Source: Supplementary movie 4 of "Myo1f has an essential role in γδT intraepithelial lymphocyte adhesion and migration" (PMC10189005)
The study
The authors use mice lacking the long-tailed class I myosins Myo1e or Myo1f, which link actin to the plasma membrane, to test what these motors do in γδ T lymphocytes of the small-intestine epithelium.

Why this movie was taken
It is one of a set of 2D migration assays. Purified, cultured γδ T cells from Myo1f-/- mice were seeded for 30 min at 37 °C in a collagen IV-coated chemotaxis slide and non-adhered cells were removed. The chemokine CCL25 (100 ng/ml) was added to the left-side plug just before imaging. No fluorescent marker is described for this assay; the frames are a single greyscale panel. One frame every 30 s for 30 min (61 frames), played at 10 frames per second. No scale bar or clock is visible. Wild-type and antibody-treated cells are in other movies.

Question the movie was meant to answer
How, if at all, do Myo1f-/- γδ T cells move when CCL25 is supplied from the left?

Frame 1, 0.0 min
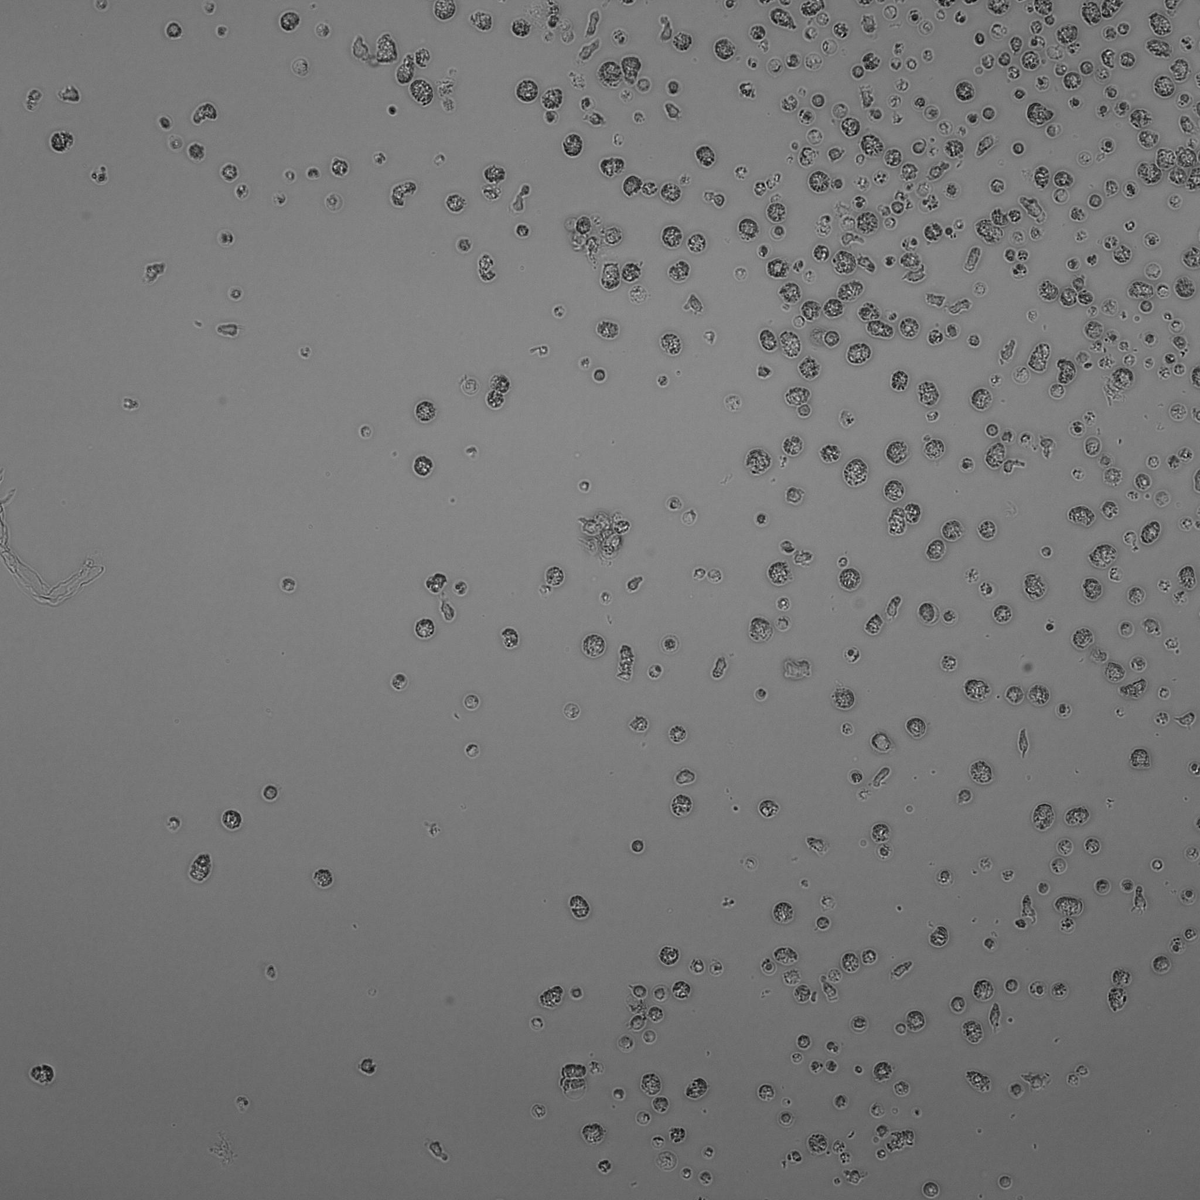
These are γδ T lymphocytes from Myo1f-/- mouse intestine, taken out of the epithelium they normally patrol and settled on collagen IV, a basement-membrane protein that T cells can grip through integrins such as α1β1. In the gut, epithelial cells secrete CCL25. Its receptor, CCR9, signals through Gi to integrins and to Rac-driven actin assembly, so a responding lymphocte typically breaks symmetry, pushes out a leading edge and drags a myosin II-contracted uropod behind. Myo1f ties cortical actin to the plasma membrane, so its loss could affect adhesion, protrusion or membrane tension. The experiment asks whether cells without it still polarise, crawl and steer toward CCL25.

At the start, most cells are round and granular, without an obvious front or rear, as expected of weakly spread or resting cells. A minority are elongated, tapered or irregular, so some can already hold an asymmetric shape; whether they crawl, a still cannot say. Sizes vary widely: the large granular cells are probably activated blasts, the small ones resting lymphocytes or dying cells and fragments. A few cells form clumps. Cells crowd the side away from the chemokine and thin out toward it, which probably reflects seeding; CCL25 has only just been added, and its gradient is still forming.

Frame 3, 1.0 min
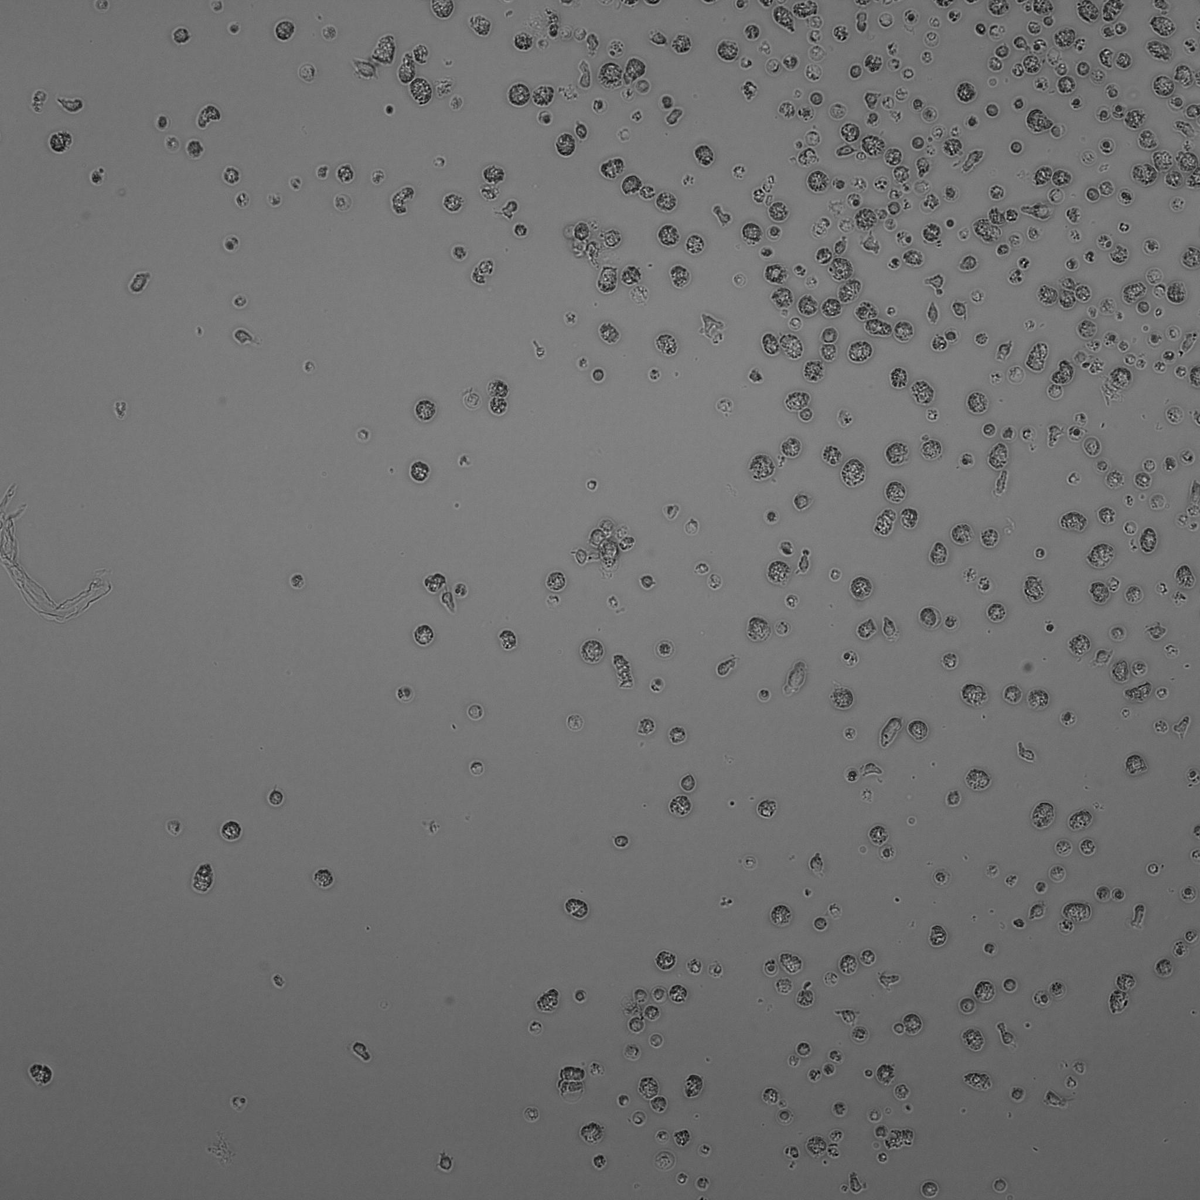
A minority of these Myo1f-/- cells are clearly motile: they remodel their outlines within 30 s, and a few move up to about a body length in a minute. Fast cycles of actin protrusion and myosin II contraction probably drive this, so losing Myo1f does not abolish either shape change or crawling. Near the sparse, chemokine-facing side, a compact, irregular cell draws itself out lengthwise and then swings round as a tapered shape. In the denser region, a tapered cell lengthens, then fans out a broad, thin front, and a flattened one narrows and turns.

The motile cells do not share a heading. One isolated cell inches toward the CCL25 side while its neighbour moves away. This looks like random crawling, expected if the gradient is still immature, but one minute is too short to judge steering.

Most round cells stay round and only shift slightly, suggesting weak adhesion; a loose fibre also moves, so some of that displacement may be fluid drift.

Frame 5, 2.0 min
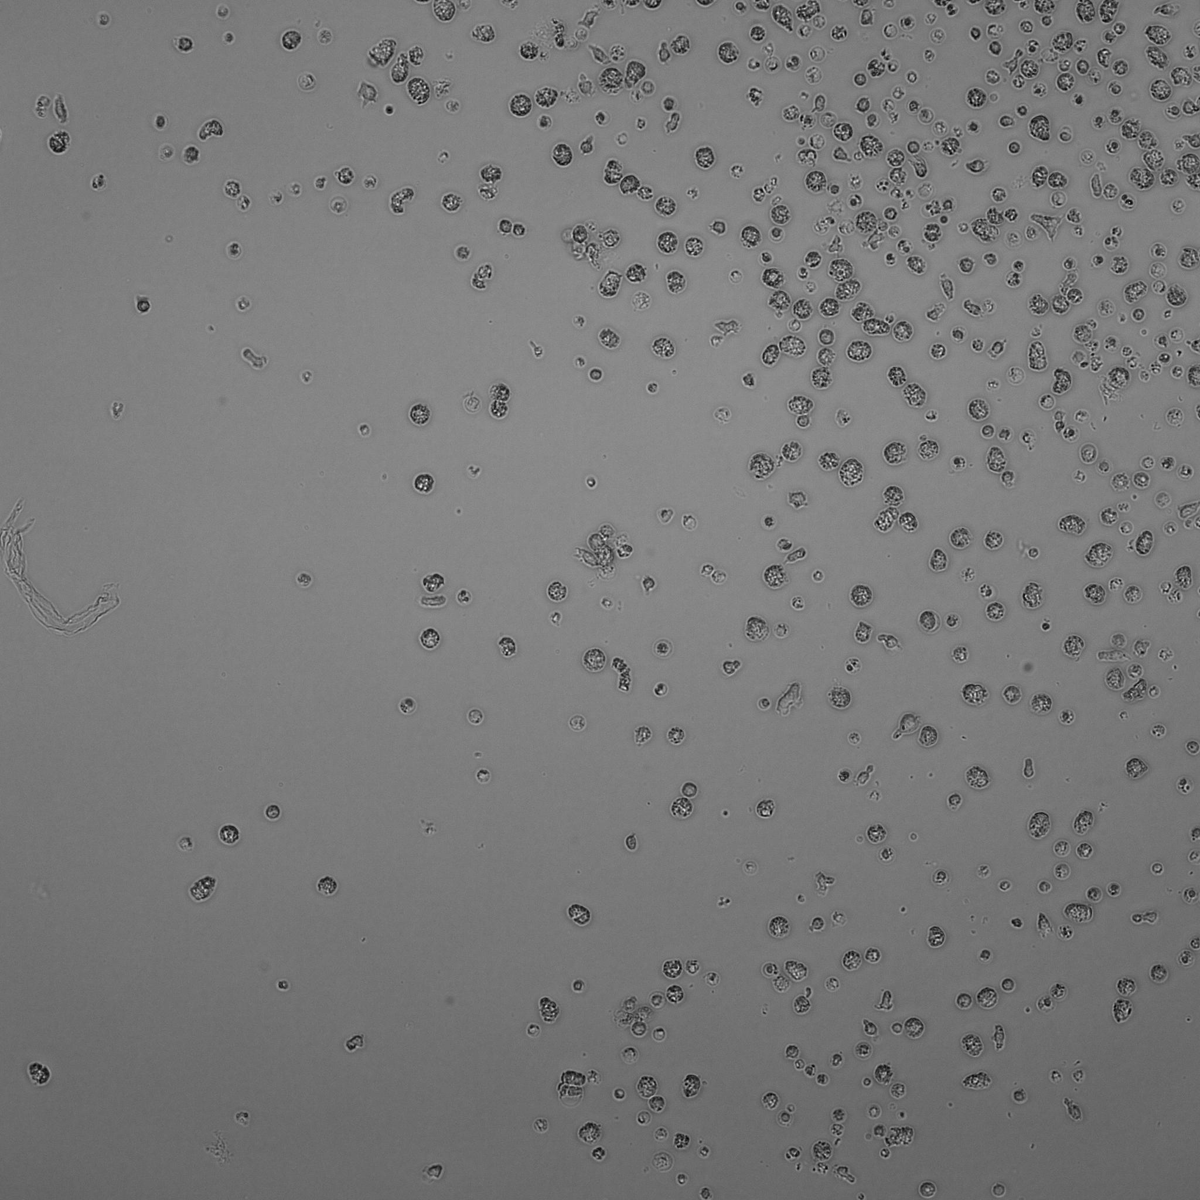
The motile Myo1f-/- cells keep cycling between shapes rather than holding one stable front. In the dense region, a fan-shaped cell pulls itself into a compact spindle and then stretches into a lobed, elongated form, while a slender cell deeper in the crowd spreads into a broad triangle. Another long cell rounds up beside a large granular one. Such switching probably reflects competition between actin protrusion, myosin II contraction and weak grip on collagen IV; without wild-type cells alongside, it cannot be assigned to Myo1f loss.

Some cells do build a front and rear: one elongated cell becomes a rounded body trailing a narrow, uropod-like tail, its body displaced away from the CCL25 side. On the sparse side, the retreating cell noted earlier continues away, and its angular neighbour has contracted into a compact sphere. Headings remain mixed, so no collective bias toward CCL25 is evident.

Most round cells still barely move. Their small shifts share a component across the field, in the direction the loose fibre takes and stronger on the sparse side, suggesting loosely attached cells carried by a weak common drift rather than cells crawling.

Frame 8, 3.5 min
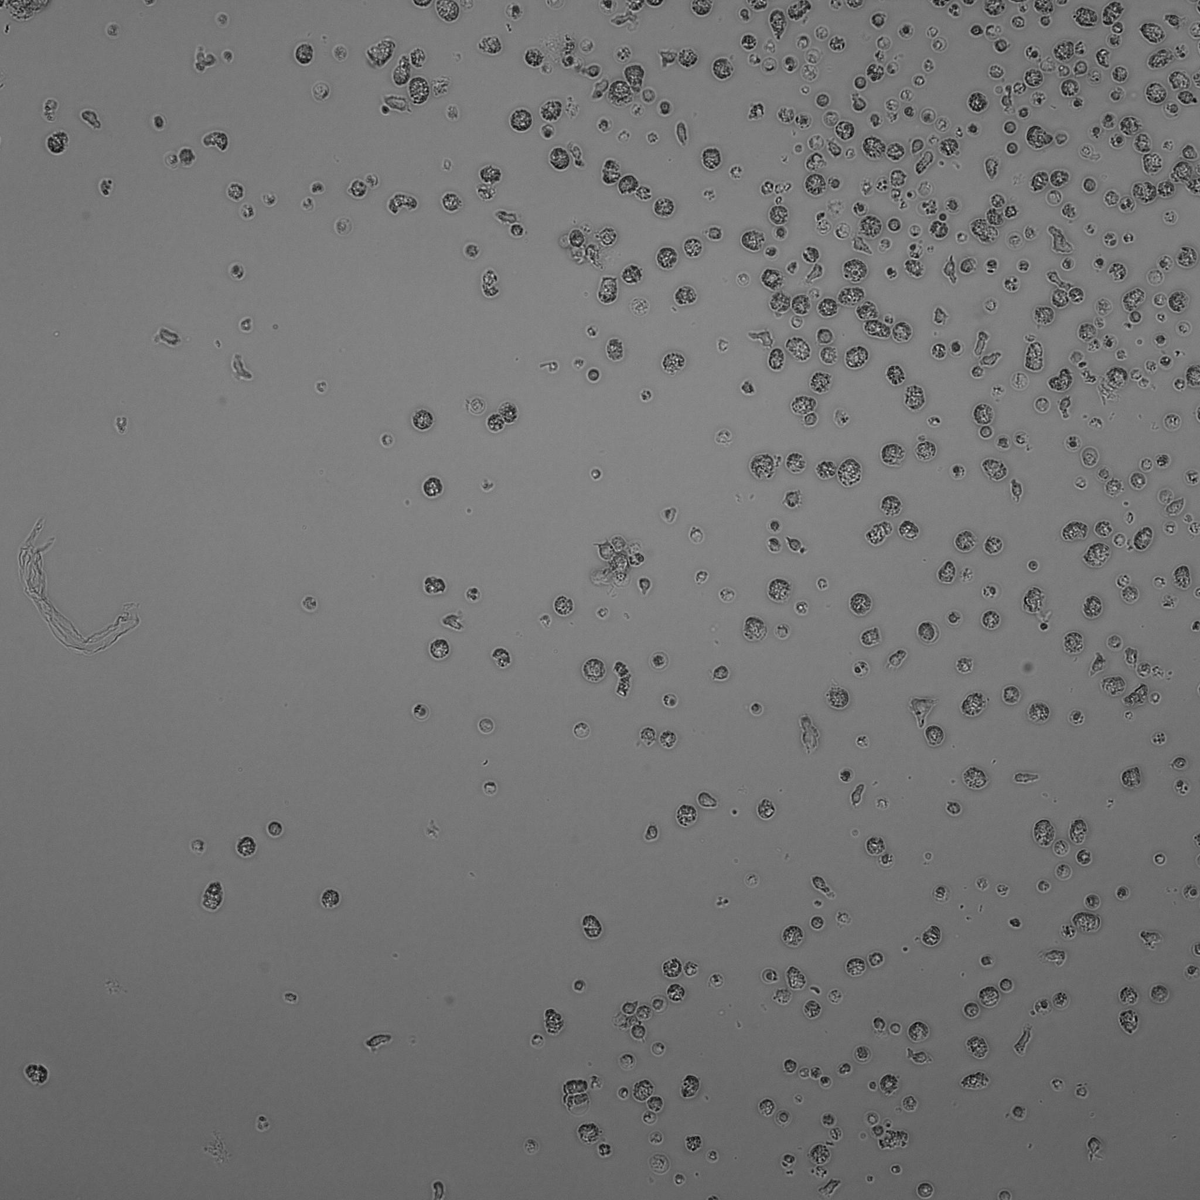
Polarised crawling continues in the active minority of Myo1f-/- cells, and some now hold a course for over a minute. Near the front of the dense region, one cell travels steadily away from the CCL25 side by more than its own length, then splays a branched front; a lobed cell nearby also moves away. Others reorient: the cell with the uropod-like tail broadens into a triangle with little net travel, probably because a new wide protrusion has outgrown a rear still gripping collagen IV.

On the sparse side, the compact sphere re-elongates and heads away from CCL25, while the formerly retreating cell stalls and turns. One small cell in the denser region edges toward CCL25. Steering remains unproven.

Most round cells on the sparse side now slide together with the loose fibre, mainly across the field and less strongly away from CCL25. This weak flow inflates apparent movement away from the chemokine a little and sideways movement more. The shape changes and turns still require active forces.

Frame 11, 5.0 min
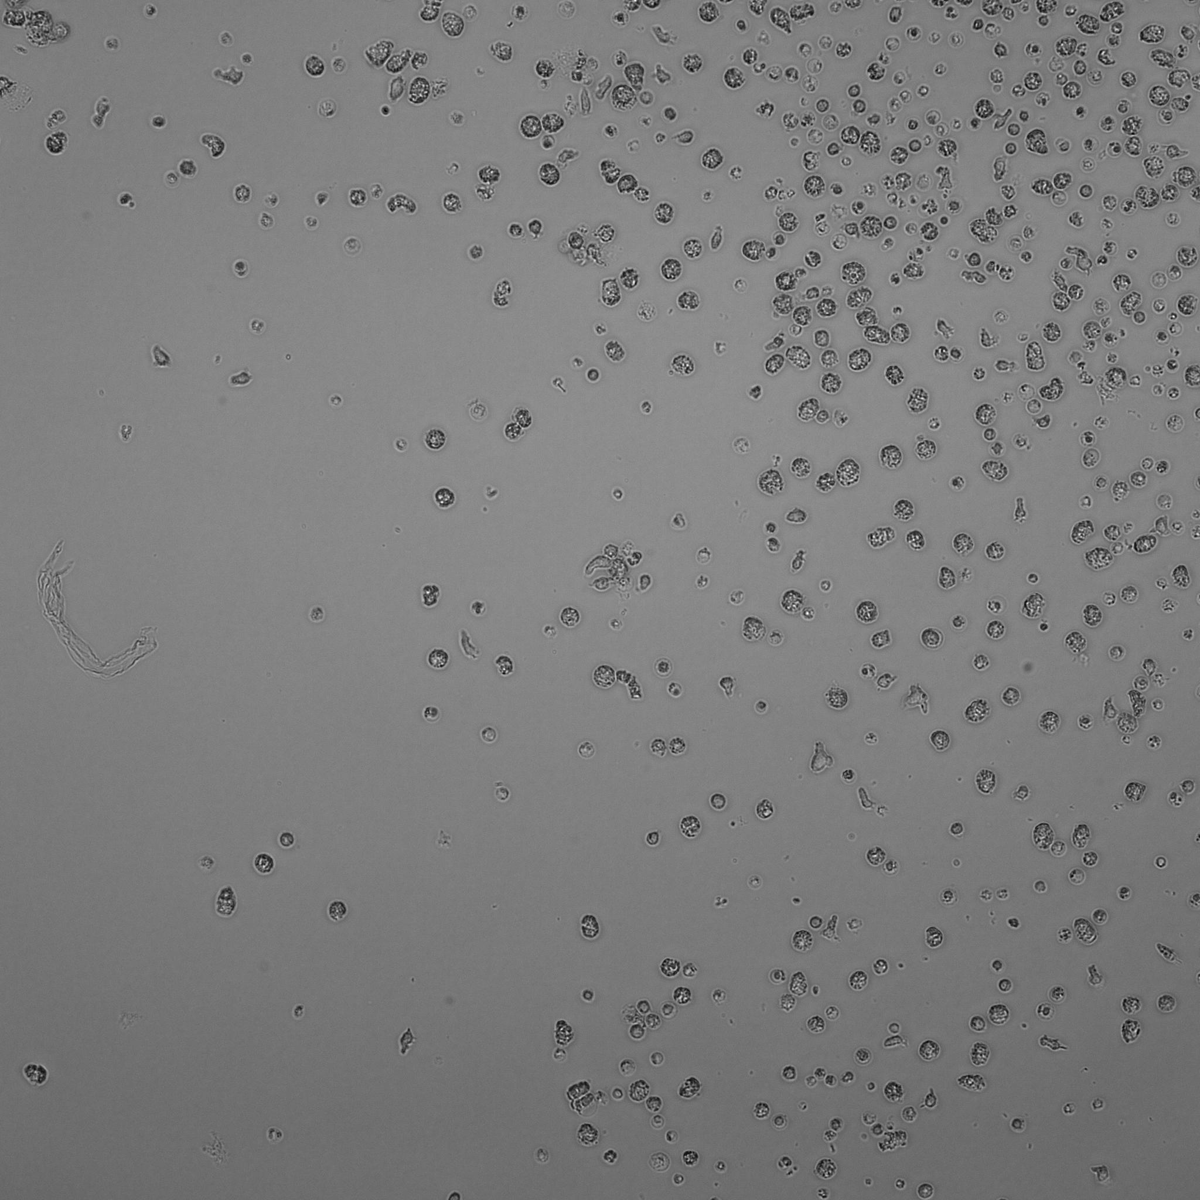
Some quiet Myo1f-/- cells are becoming active, so a round shape does not mark a permanently inert cell. In the upper middle, one holds a sphere until 4.0 min, then becomes a teardrop and a slender spindle within a minute. Inside the central clump, a cell stretches into a curved arm but stays attached, probably held by cell-cell contacts.

Crawling still includes moves away from CCL25. One tapered cell leaves a nearly stationary partner, travels about two body lengths in that direction and then contracts into a compact shape. Drift alone cannot explain that separation. On the sparse side, a wedge-shaped cell edges slightly toward CCL25 against the drift. Headings therefore remain mixed, with no clear attraction.

The fibre and several sparse-side round cells slide together again, supporting weak flow, while other round cells hold position. Grip on collagen IV probably varies from cell to cell, so net displacement would mix crawling with passive transport.

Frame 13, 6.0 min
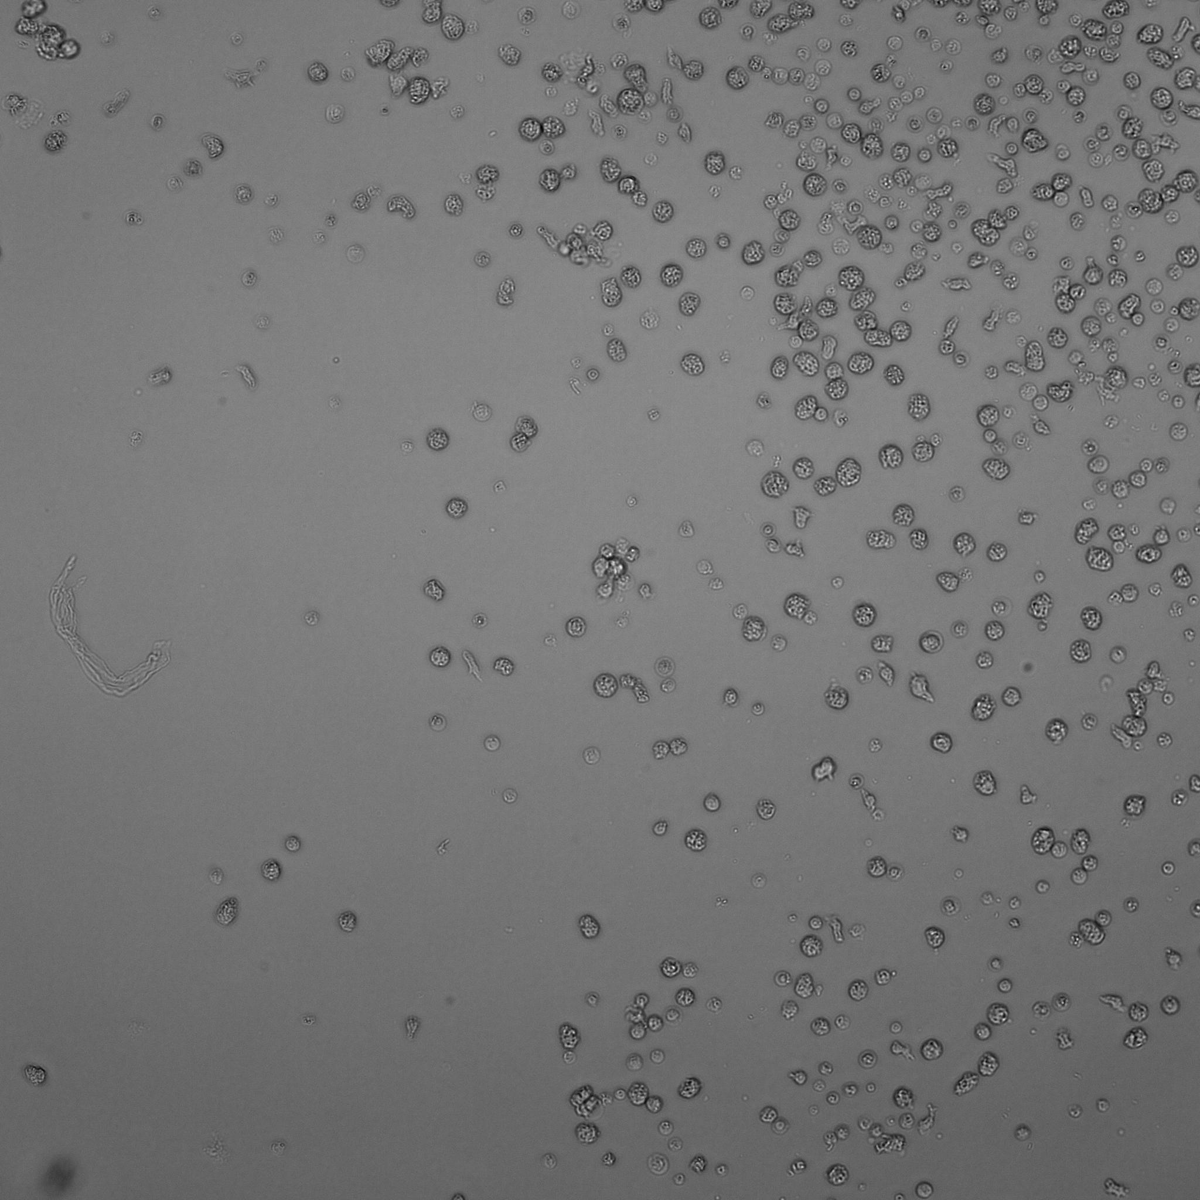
Contraction is resetting several of these Myo1f-/- cells, and some then choose a new axis. In the central clump, the curved arm is largely withdrawn by 5.5 min and the cluster becomes compact. Nearer the dense region, a tapered cell rounds up within 30 s. A sparse-side cell also condenses, then re-extends as a thin spindle along a steeper axis. Myosin II contraction with loss of local grip probably erases the old front before Rac-driven actin builds another, a cycle that evidently does not require Myo1f.

The cell with the splayed front becomes a teardrop with a single tail, suggesting that one protrusion has outcompeted the others. A small round cell beside the upper clump elongates and reaches it, moving away from CCL25. The wedge-shaped cell no longer edges toward CCL25 but moves mostly across the field, so its earlier heading did not persist.

The fibre still drifts obliquely away from CCL25. Focus changes at 6.0 min, so the paler cells need not be dying.

